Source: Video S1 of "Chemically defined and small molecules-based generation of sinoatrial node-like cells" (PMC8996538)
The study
The authors work on a chemically defined protocol for turning human pluripotent stem cells into sinoatrial node-like (pacemaker-type) heart cells. They test small molecules acting on WNT, RA and FGF signalling, and a metabolic selection step.

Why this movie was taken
It shows the CDM3 group, the basic cardiac differentiation used as the control, without the later pathway modulators. Cells on Matrigel got CHIR99021 (GSK3 inhibitor) on days 0-2, then WNT-C59 (WNT inhibitor) on days 2-4, then plain CDM3 medium. It is a single-panel transmitted-light view with no fluorescent marker. Scale bar 500 µm. Three lines were used in the study (HSF-iPSC, UiPSC, H9 hESC); which one is filmed is not stated. The text cites the movie when describing day 7, but the exact day filmed is not certain. The frame interval is not given; about half of the frames are duplicates. The red Chinese text is a screen-recorder watermark.

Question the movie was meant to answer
Do cells in the CDM3 culture show any movement, and if so, where in the field and with what pattern in time?

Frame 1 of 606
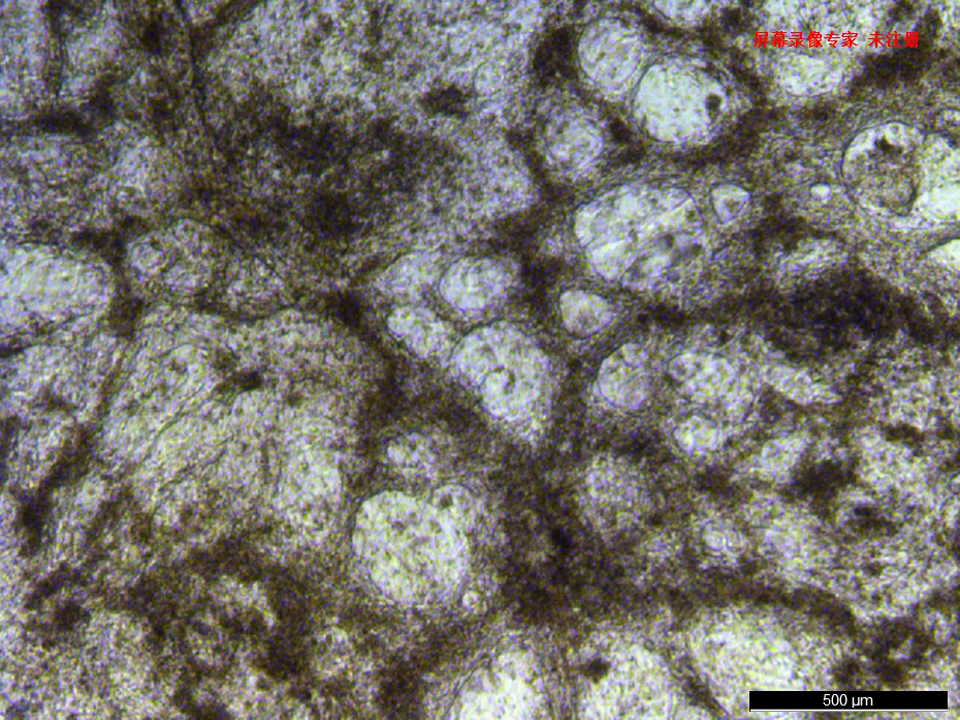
These human pluripotent stem cells have been steered toward heart by a WNT pulse, then a WNT block: CHIR99021 stabilises β-catenin and drives cells to mesoderm, and WNT-C59 then stops WNT secretion so that mesoderm can become cardiac. In similar protocols, cardiomyocytes begin beating spontaneously at about a week. Membrane and calcium-store pacemaking depolarises them, calcium enters and triggers more release from the sarcoplasmic reticulum, and myosin pulls on young sarcomeres. Gap junctions pass the excitation on, so a connected sheet can twitch together while non-muscle neighbours are only tugged along.

The culture has already organised into a continuous tissue: dense, probably multilayered ridges transmit little light and join into a network around rounded, thinner areas, many roughly 100–300 µm across, with smooth, curved margins that suggest a sheet under tension. Some of these areas still contain cells or debris, so they may be thin monolayer, gaps or fluid-filled domes. The ridges are plausible sites for cardiomyocytes, but without a marker neither cardiac nor pacemaker identity can be read here.

One still frame cannot show contraction. The movie will test whether parts of this control tissue move, whether they move together, and whether the motion repeats rhythmically, as beating would, or drifts slowly, as migration would.

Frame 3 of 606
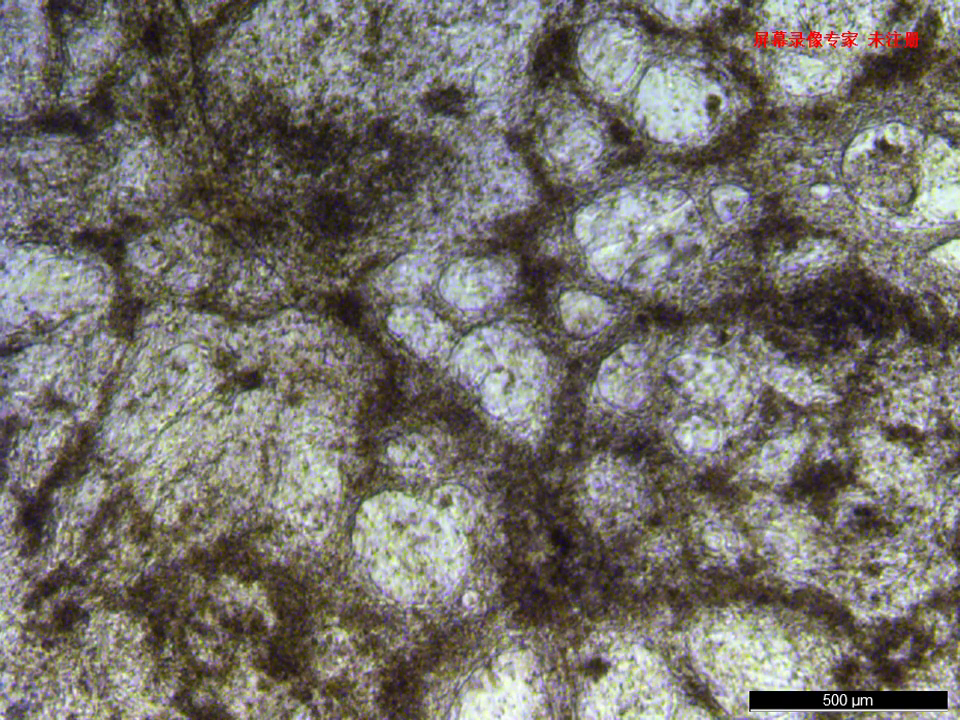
The tissue has probably begun to contract within this single step. The oval area, the triangular area beneath it and the pair of rounded areas beyond the oval shift together by about 2–3 µm, while the broad striated sheet shifts by roughly 1.5 µm in a different direction, toward the dense dark area that adjoins it. Such small shifts are easy to take for image flicker, but neighbouring structures agree in direction and different regions move in different directions, which neither flicker nor a jolt of the stage would produce.

If these are cardiomyocytes, this would be the start of a beat: depolarisation has opened calcium channels, the sarcoplasmic reticulum is adding its own calcium, and the first cross-bridges are taking up slack in the cells and matrix before shortening becomes obvious. A beginning alone can't show rhythm, and a slow one-way creep isn't yet excluded. With duplicated frames, the interval may hold only one new image, so it gives no speed.

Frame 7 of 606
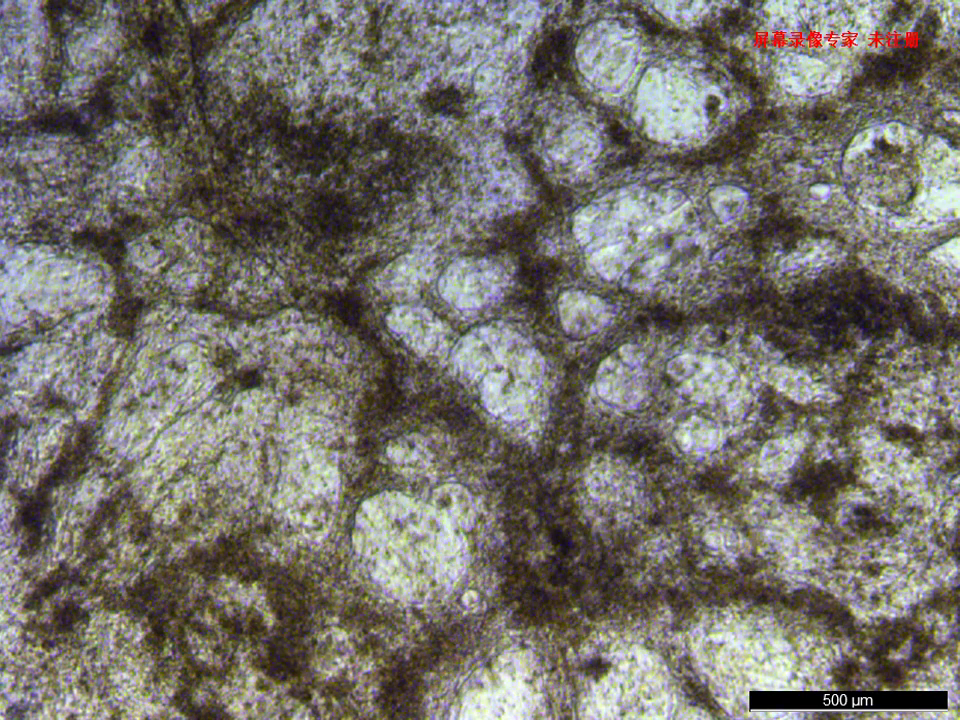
The tissue is now contracting, and over much of the field rather than in one patch. The oval area, the small triangular area and the rounded areas beside it are drawn a further 2–3 µm toward the ridge between them and the broad striated sheet, so that the triangular area is now about 5 µm from where it lay at the start. The sheet moves as well, by about 2 µm in this step, but at a steep angle to the oval's motion: both are being drawn toward the dense dark area between them, which itself shifts little. Because regions move in different directions at the same moment, a stage or camera jolt can't explain it.

Motion converging from several sides suggests that force is generated around that dense area and passed through junctions and matrix to its neighbours. Probably, cardiomyocytes there are shortening as calcium binds troponin and lets myosin pull on actin. The thinner areas may be passive markers of that strain, so the largest movement need not mark the beating cells, nor a pacemaker site.

The tissue has not yet sprung back. Return and repetition would be needed to call it beating.

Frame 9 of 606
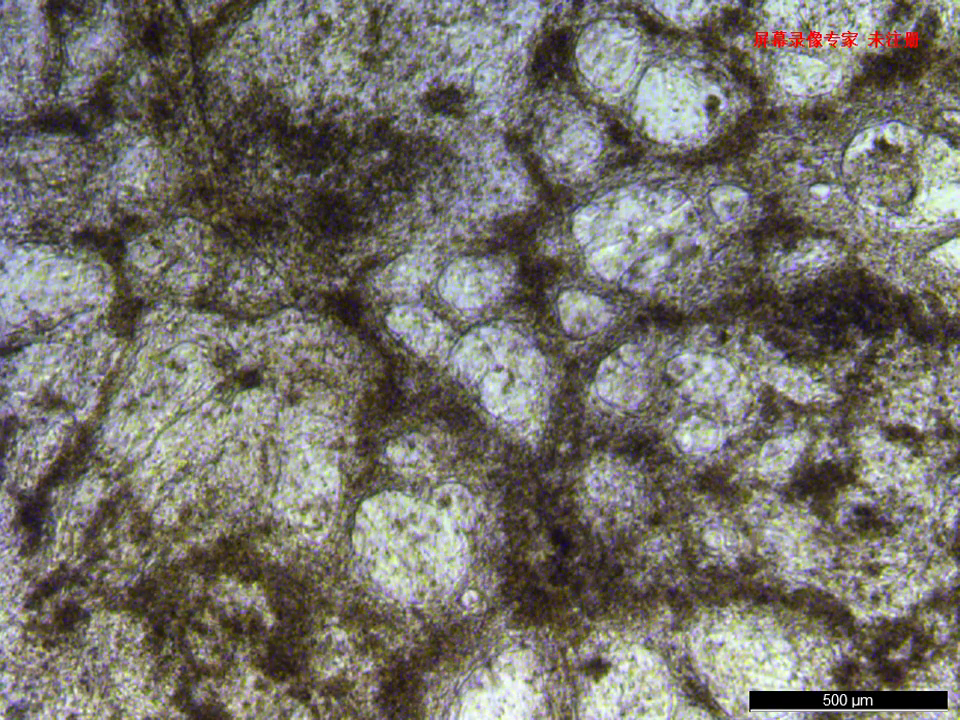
The tissue holds its contracted position over this interval, with only the slightest hint of recoil. The triangular area stays about 5 µm from its starting position, and the oval, the rounded areas and the striated sheet likewise remain displaced, each to within about half a micrometre. The whole field therefore pauses together, as it moved together.

This fits the short phase near peak shortening, when calcium is still bound to troponin and myosin force roughly balances the elastic pull of surrounding cells and matrix. Relaxation would follow as SERCA and the sodium–calcium exchanger clear calcium. The hold is not a return to rest, because the tissue has not gone back to its first layout. It could still be a lasting shift rather than a beat, since nothing has recoiled. With duplicated frames, the pause may cover only one new image, so its length can't be read as a contraction time.

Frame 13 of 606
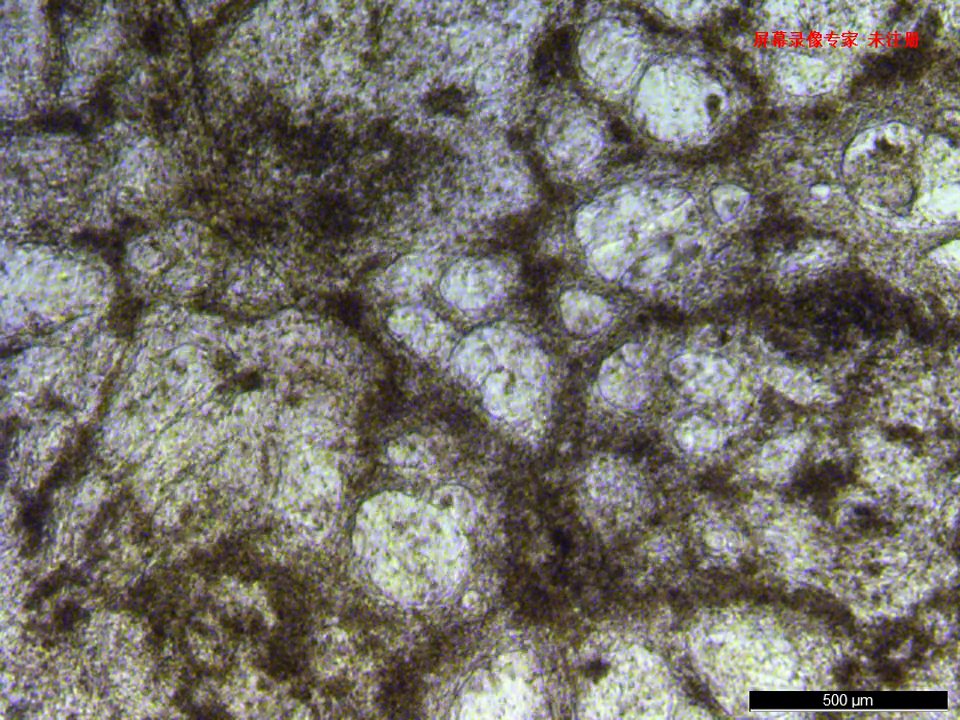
The tissue now springs back across the field, as expected if cardiomyocytes are relaxing after a contraction. The triangular area recovers about 5 µm and the oval, the rounded areas on both sides of the ridge and the striated sheet about 3 µm each, reversing their earlier movements. Each region returns along its own direction, the sheet at a steep angle to the oval, so the field isn't simply drifting back.

The return builds over successive images rather than in one jump. Probably SERCA and the sodium–calcium exchanger are lowering calcium, myosin is releasing actin, and stretched cells and matrix are pulling the tissue back elastically. This supports reading the earlier pause as the contracted phase rather than rest. Cell crawling would rarely reverse together like this.

One small out-and-back movement favours a beat but doesn't establish rhythm. The force-generating cells probably lie in or near the dense area on which the pull converged; their type and pacemaker origin remain unknown.

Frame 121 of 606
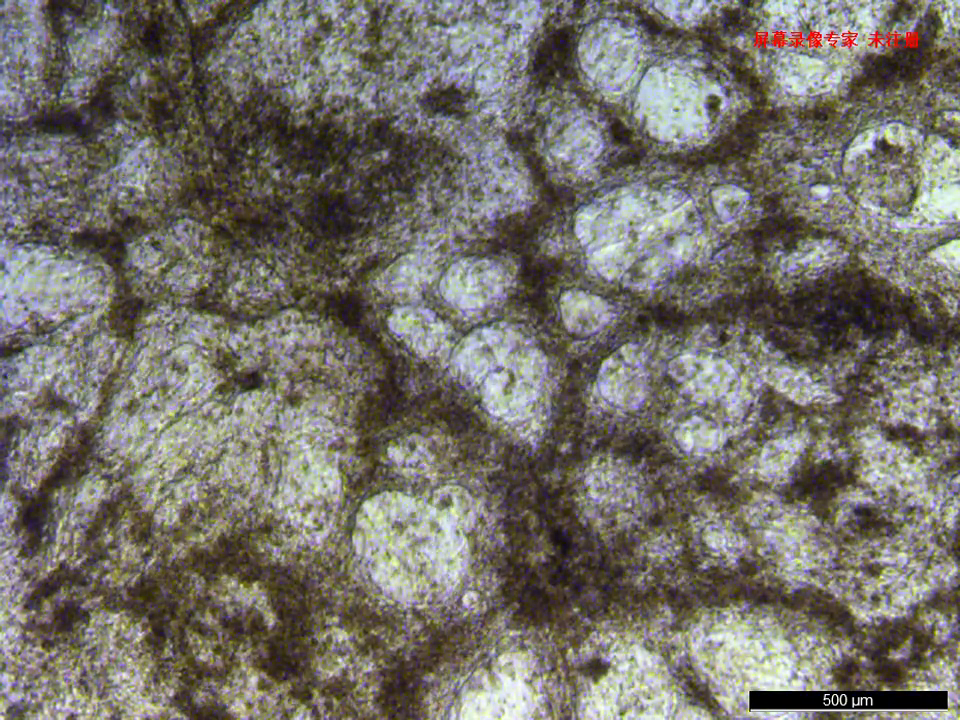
The culture is beating: since the first out-and-back shift it has completed about nine more cycles, one every 12 frames or so. The oval, triangular and rounded areas are drawn 4–6 µm toward the ridge each time, and the striated sheet moves about 4 µm in the same beats along its own direction, as do the large rounded area beside it and tissue toward the field's edges. All regions beat one for one, so the motion is tissue-wide. Pull and release each take only about three frames, so neither is clearly quicker at this sampling. Crawling cells wouldn't produce such reversals.

Between beats the tissue returns to almost the same layout, so the strain is mostly elastic. The sheet may contain beating cells or be stretched passively by its neighbours; motion alone can't tell.

The oval's interior is clearing for a different reason: a dark clump about 100 µm across slides roughly 50 µm out of its lower part toward the dense ridge below. The clump also swings by about 5 µm with each beat, like the tissue, so it probably lies on or close to the beating surface, as shed cells or debris would.

Beating alone doesn't identify pacemaker cells, since early working-type cardiomyocytes also beat spontaneously, and a rate needs the missing frame interval.

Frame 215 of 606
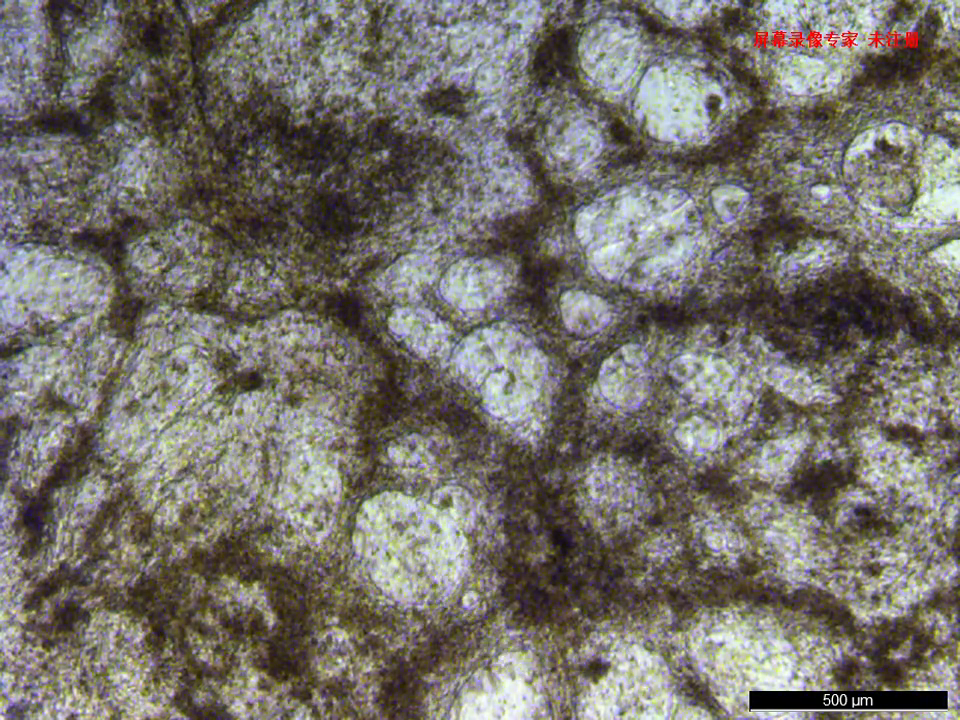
The tissue is still beating, and over about eight more cycles the contraction shows no weakening, spread or lasting change. In each beat the oval area, its triangular neighbour and the rounded areas are drawn toward the dense ridge, stay near full pull for several frames, then go back. At rest, their rims match the earlier resting layout, so the strain remains elastic.

Recovery to the same state beat after beat suggests cardiomyocytes whose calcium release and removal are balanced: what enters the cytosol each time is probably pumped back or extruded before the next beat, avoiding sustained contracture. The small triangular area moves farther than the oval, about 6 µm against 4.5 µm, perhaps because it is closer to the shortening cells or more compliant. The striated sheet keeps beating in step, moving about 4 µm toward the dense dark area, whereas the dense area itself shifts only about 2 µm. That is the pattern expected if the tissue is drawn in from several sides around this area. Whether excitation starts there can't be seen without a calcium or voltage signal.

The dark clump has slid a further 70 µm or so, out of the oval and onto the dense ridge, without disturbing the beat.

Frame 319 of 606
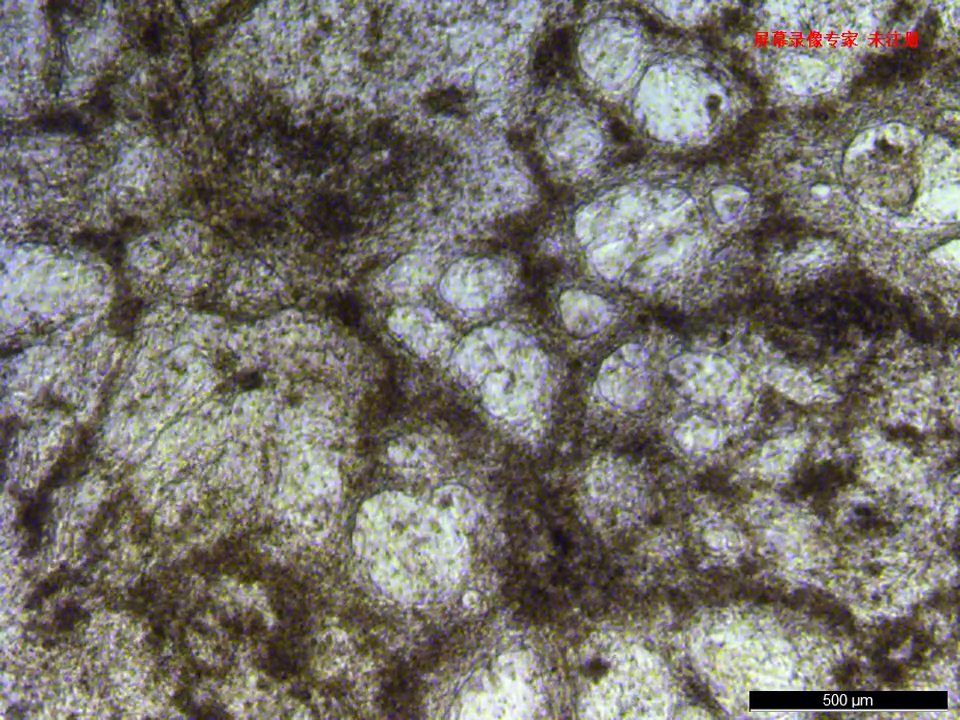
The tissue is still beating across the field, with no lasting change after about nine more cycles. In this beat, the oval area and the rounded area below it sit at rest, then shift together by several micrometres toward the ridge, stay there for a few frames and are nearly back by the end. Their resting outlines match those seen before, so the tissue shows no sign of contracture or mechanical remodelling.

The pull again lasts only a few frames, much like the first beat, which suggests a stable calcium and cross-bridge cycle. Such persistence probably needs steady ATP for myosin, SERCA and the sodium pump, whose sodium gradient drives calcium out through the exchanger. The sampling here is too coarse to say whether release is slower than the pull.

The striated sheet beats in the same cycle, drawn about 4 µm toward the dense dark area, and tissue at the far edge of the culture moves too. No new region has been recruited, because all of them were already beating together. The dark clump crosses the ridge in this interval, about 95 µm, and reaches the margin of the rounded area beyond; passing over dense tissue without stopping suggests it isn't embedded in it.

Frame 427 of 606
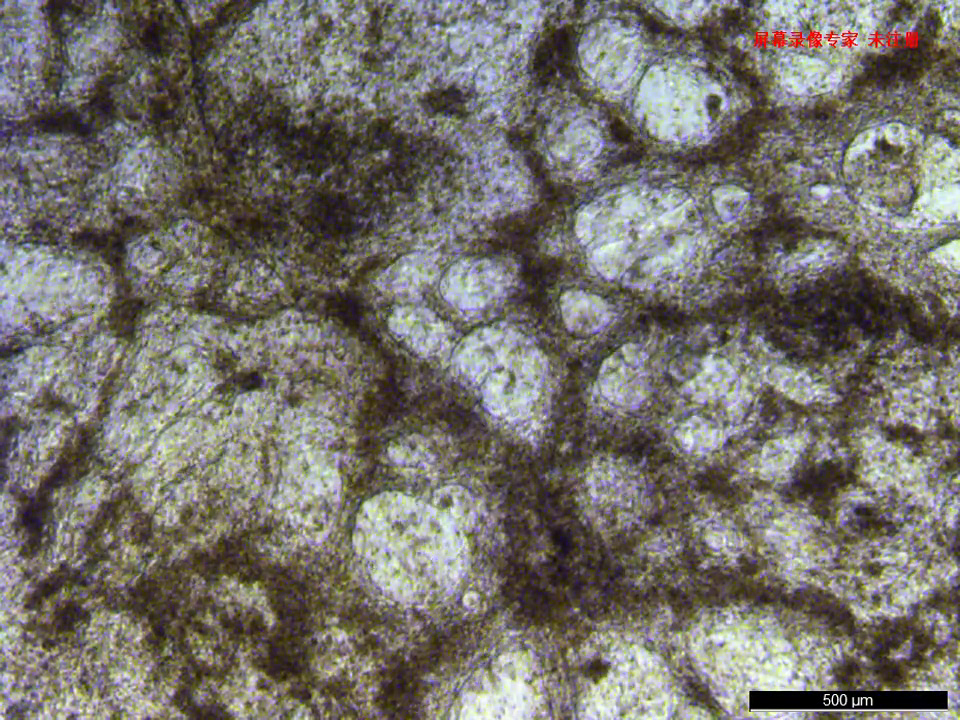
The tissue is still beating about nine cycles later, and it hasn't been reshaped. From rest, the oval area, the small triangular area beneath it and the larger rounded area nearby shift together by several micrometres toward the ridge bordering the striated sheet. They hold near full pull for a few frames, then return to their earlier resting outlines. Pull and release look about equally brief at this sampling, so they say nothing firm about how fast calcium is cleared.

The tissue on both sides of the inner dark strand moves the same way instead of converging on it. That strand is therefore probably being carried along. The striated sheet meanwhile moves about 4 µm at a steep angle to this, so the two sides are drawn in toward the dense dark area that adjoins the sheet and its edge facing the small rounded areas. The main shortening cells probably lie around there, although uneven stiffness could also skew the motion.

One rounded area beside the patch now has a dimmer corner that persists through the whole beat, so it isn't a contraction phase. It is the dark clump that left the oval and crossed the ridge, now sliding over this corner, so it reflects loose material rather than a change in focus or in the cells underneath.

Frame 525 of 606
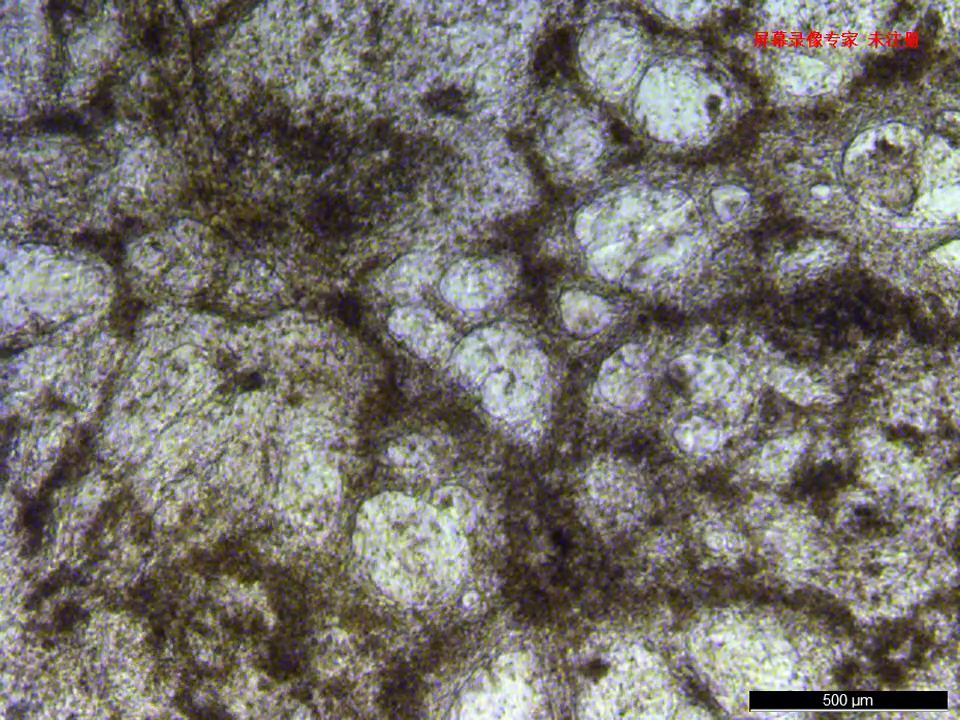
The tissue keeps beating, and its resting state is much the same as many cycles ago. In this beat the oval area, the small triangular area beneath it and the larger rounded area nearby are drawn several micrometres toward the ridge bordering the striated sheet, then return to their earlier outlines and are at rest again by the end. The sheet moves in the same beat, about 4 µm toward the dense dark area. Beat size and timing match those at the start, so calcium handling and energy supply probably remain steady.

The dim corner in the rounded area beside the patch has become a darker, more compact spot that persists throughout the beat. Its neighbours don't darken with it, so a general focus change is unlikely. It is the same dark clump, which has slid about 75 µm farther, across the corner to the rounded area's rim. Shed cells or debris lying loosely on the tissue, or in the thin layer of medium just above it, would fit best, though this is a guess. Contracting muscle is a poor explanation because the spot doesn't come and go with each beat.

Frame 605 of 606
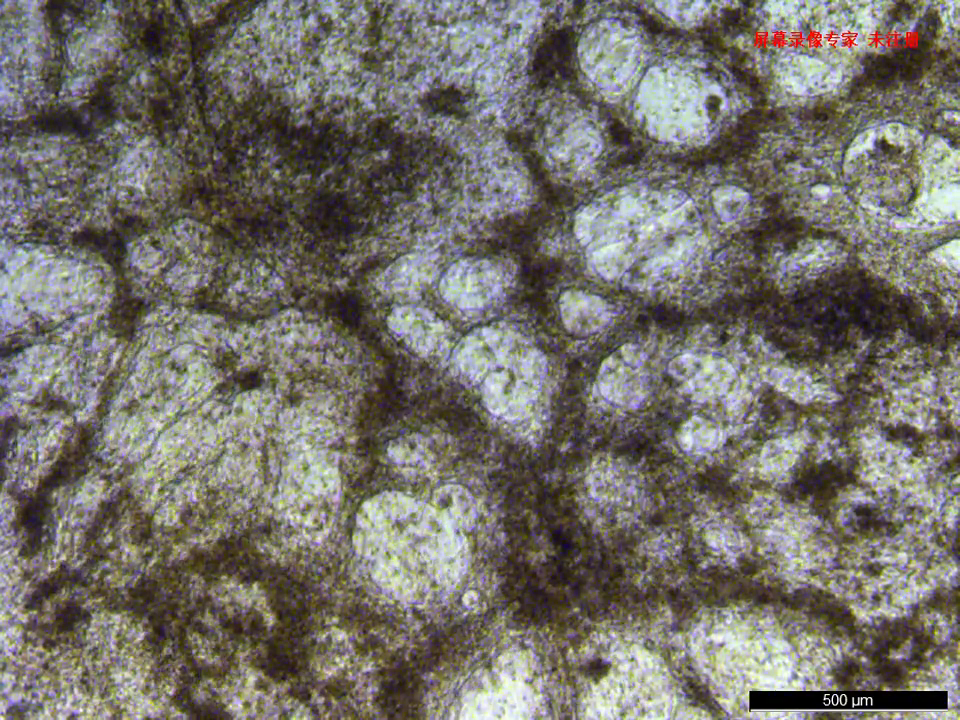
The tissue is still beating as the movie ends, and the last view catches it about halfway through relaxing. From rest, the oval area, the small triangular area beneath it and the larger rounded area move together toward the ridge bordering the striated sheet within a few frames, stay pulled for a few more and have recovered roughly half the distance. The striated sheet takes part in the same beat. The small offset from the previous view is therefore beat phase, not remodelling.

The dark spot has left the neighbouring rounded area while its rim remains. It hasn't vanished: the clump has slid about 90 µm on, over the rim and onto the darker tissue beyond. Across the movie it travels about 400 µm in some 50 beats, too far for crawling cells at any plausible beating rate, so loose shed cells or debris are more likely.

This control culture shows some 50 repeated, evenly spaced contractions in which all tissue that visibly moves keeps the same rhythm. WNT activation followed by inhibition has thus probably produced functional, coupled cardiomyocytes here without later modulators. Whether any are pacemaker-type would need markers or action-potential recordings.

